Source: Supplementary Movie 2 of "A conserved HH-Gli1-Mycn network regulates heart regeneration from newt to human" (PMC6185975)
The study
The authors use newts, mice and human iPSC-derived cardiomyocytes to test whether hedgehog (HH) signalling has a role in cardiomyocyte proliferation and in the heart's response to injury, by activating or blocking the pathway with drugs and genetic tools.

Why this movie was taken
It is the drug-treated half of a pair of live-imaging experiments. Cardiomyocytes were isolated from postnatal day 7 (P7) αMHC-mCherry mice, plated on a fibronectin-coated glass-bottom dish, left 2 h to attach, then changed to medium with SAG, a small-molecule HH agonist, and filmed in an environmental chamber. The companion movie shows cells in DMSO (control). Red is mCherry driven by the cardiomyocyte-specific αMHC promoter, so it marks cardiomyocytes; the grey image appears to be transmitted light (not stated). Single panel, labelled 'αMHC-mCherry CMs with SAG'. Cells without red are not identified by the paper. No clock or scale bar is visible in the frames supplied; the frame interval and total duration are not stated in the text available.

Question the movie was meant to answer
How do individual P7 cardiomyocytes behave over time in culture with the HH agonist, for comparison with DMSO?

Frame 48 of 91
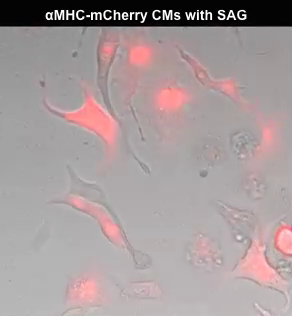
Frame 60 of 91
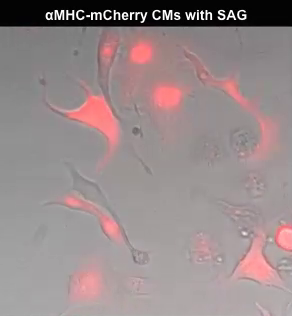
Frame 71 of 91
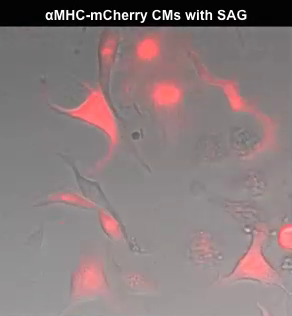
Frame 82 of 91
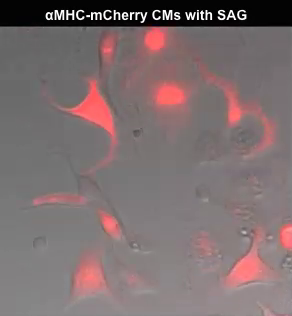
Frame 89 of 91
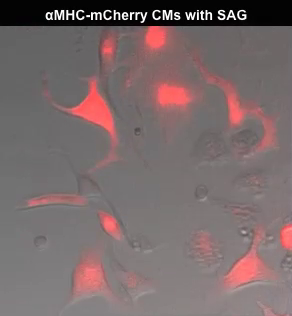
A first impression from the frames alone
One elongated cardiomyocyte becomes two mCherry-positive bodies without ever rounding up. The frames show a compact mCherry oval lengthening, forming two swellings by about frames 41-48, thinning between them over many frames, and parting at about 64-68, with a clear gap by 81-89. Both bodies keep their signal. From established knowledge, animal cells usually round and furrow quickly when they divide, and many P7 mouse cardiomyocytes are binucleate. My inference is that three routes fit: division while attached, a binucleate cell torn in two by traction without new mitosis, or two overlapping cells sliding apart. Traction splitting would matter most, because a live film or cell count would score it as proliferation although no DNA was replicated.

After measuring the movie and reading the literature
Heart cell slowly parts without visible rounding
One mouse heart cell that the paper marks as dividing stretches, thins and parts over roughly a day without being seen to round up, and the film alone cannot tell true division from a cell pulled in two or two overlapping cells sliding apart.

The tests that would decide how this cell became two (nuclei, DNA replication, membrane continuity, traction) cannot be run on this film. What is seen is one event, in 1 of 2 movies.

A spindle-shaped red cardiomyocyte in the SAG film starts as one compact oval and ends as two separate red bodies. It lengthens from 44 to 75 px; a waist appears at frame 25, earlier than the first reader said; the neck falls to 40% of the smaller lobe by frame 52 and 7% by frame 67; the gap then widens. Before parting its eccentricity never drops below 0.906. One neighbouring cell that does round up, before breaking apart, reaches 0.31, so lasting rounding would have been seen.

Three measurements temper this. The film has about 29 distinct exposures, spread over 56 h by the figure's labels, so 'never rounds' means 'not at roughly two-hour sampling'. The largest drop in neck width falls within one exposure step, frames 49 to 52. And the left body dims and loses its bright focus, so it may lack a nucleus.

The event is not overlooked. Fig. 4k follows this cell with arrowheads and calls it the dividing cardiomyocyte, and the text uses it as evidence that SAG makes P7 cardiomyocytes divide. What I did not find there is a remark on its slow, rounding-free course, or nuclear evidence in the filmed cell.

The course fits ordinary division poorly. The nearest comparable study filmed P1 mouse cardiomyocytes every ten minutes; those completing cytokinesis rounded, binucleate ones included. Here a waist lasts about fourteen exposures while the cell stretches. The authors describe P7 isolates as >95% binucleated, so my leading inference is one binucleate cell parting without mitosis at that time (about 43%). Salamander myofibres split without DNA synthesis; human iPSC cardiomyocytes, however, did not take this route.

Two overlapping cells sliding apart remain the strongest rival (about 30%). I tested for a boundary: inside the oval at frames 1-31 dark-line strength is 6-9 against 21-30 at the rim, which counts against overlap but cannot exclude a thin one. From frame 43 the lower body keeps its own rim while the other tapers along it, and rods dock and leave in the control. Division with rounding missed, or while spread, stays possible (about 24%).

One event against one control field cannot show drug dependence. What is left is a caution about one filmed cell: this film does not by itself establish that it divided by mitosis, nor that it did not.

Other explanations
(1) Two overlapping or end-to-end cells sliding apart, about 30%. For: from about frame 43 the lower body keeps its own oval rim while the upper rod tapers along its flank to a point at 58-67; the final left body is a narrow rod; normalised total red does not rise; in the control, thin rods drift, dock and leave; a mCherry-poor cell already lies along this one. Against: interior dark-line strength at frames 1-31 is well below the rim, though faint interior maxima, about 0.9 um per px and compression could hide a thin overlap; the red neck is continuous through frame 61.
(2) Division while spread, or mitosis missed between exposures with slow abscission; this is the paper's reading, about 24%. For: SAG raises EdU+ P7 cardiomyocytes in the same paper (Fig. 4d-f); tumour cells can divide elongated in 3D collagen or narrow channels (PMC4872764); one sharp narrowing step at 49-52. Against: on 2D, cells normally round; no rounding, round-cell furrow or midbody seen; the waist is present for many exposures; unequal products. No nuclear, Aurora B or EdU readout is shown for this cell.
(3) Display, focus or bleaching artefact, about 3%. Grey darkens and red brightens steadily and chroma blocks exist, but the gap also appears in luminance and widens far beyond the blur.

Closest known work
NEAREST, same event: PMC6185975 (source, opened): same cell, called dividing. Left as new: only the measured slow, rounding-free course and the doubt it raises.
NEAREST, same kind of experiment: PMC4558647 (opened): live P1 Myh6-lineage mouse cardiomyocytes; completed cytokinesis, also in binucleate cells, accompanied by mitotic rounding; spread cells on rigid matrix became binucleate. Differs: P1, nuclei visible, 10 min interval, no slow parting reported in the passages read.
PMC8880351 (opened): hiPSC cardiomyocytes at 5 min; binucleate cells re-entered M phase instead of giving one nucleus to each daughter. Speaks against the non-mitotic route, in another cell type.
PMC509293 (opened): isolated salamander myofibres cellularise or break into viable fragments without S-phase entry; cites drug- or Msx1-induced fragmentation of mouse myotubes. Same idea, skeletal muscle, with nuclei and thymidine labelling.
PMC7938889 (opened): osteoclasts fission into motile daughters; other cell type.
PMC4872764 (opened): tumour cells divide elongated in 3D collagen; differs from 2D glass.
PMC12136222 (opened): adult human cardiomyocytes scored as cytokinetic in 30 min time-lapse after CCNA2.
PMC6906479 (opened): nothing relevant in the passages found.

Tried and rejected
Smooth 91-frame kinetics: rejected, only about 29 distinct exposures. Exact timing from Fig. 4k labels: rejected, panels do not map evenly onto frames. Integrated red as a test for a second cell or for growth: not decisive, display gain drifts. Bright foci as nuclei: unusable without a nuclear marker. Internal dark line as an overlap test: informative only before about frame 52. Control as a test of SAG dependence: unusable with one field each and one event. Tests that cannot be run here: nuclear count, DNA content, EdU, Aurora B or anillin, membrane continuity, traction, shorter interval.

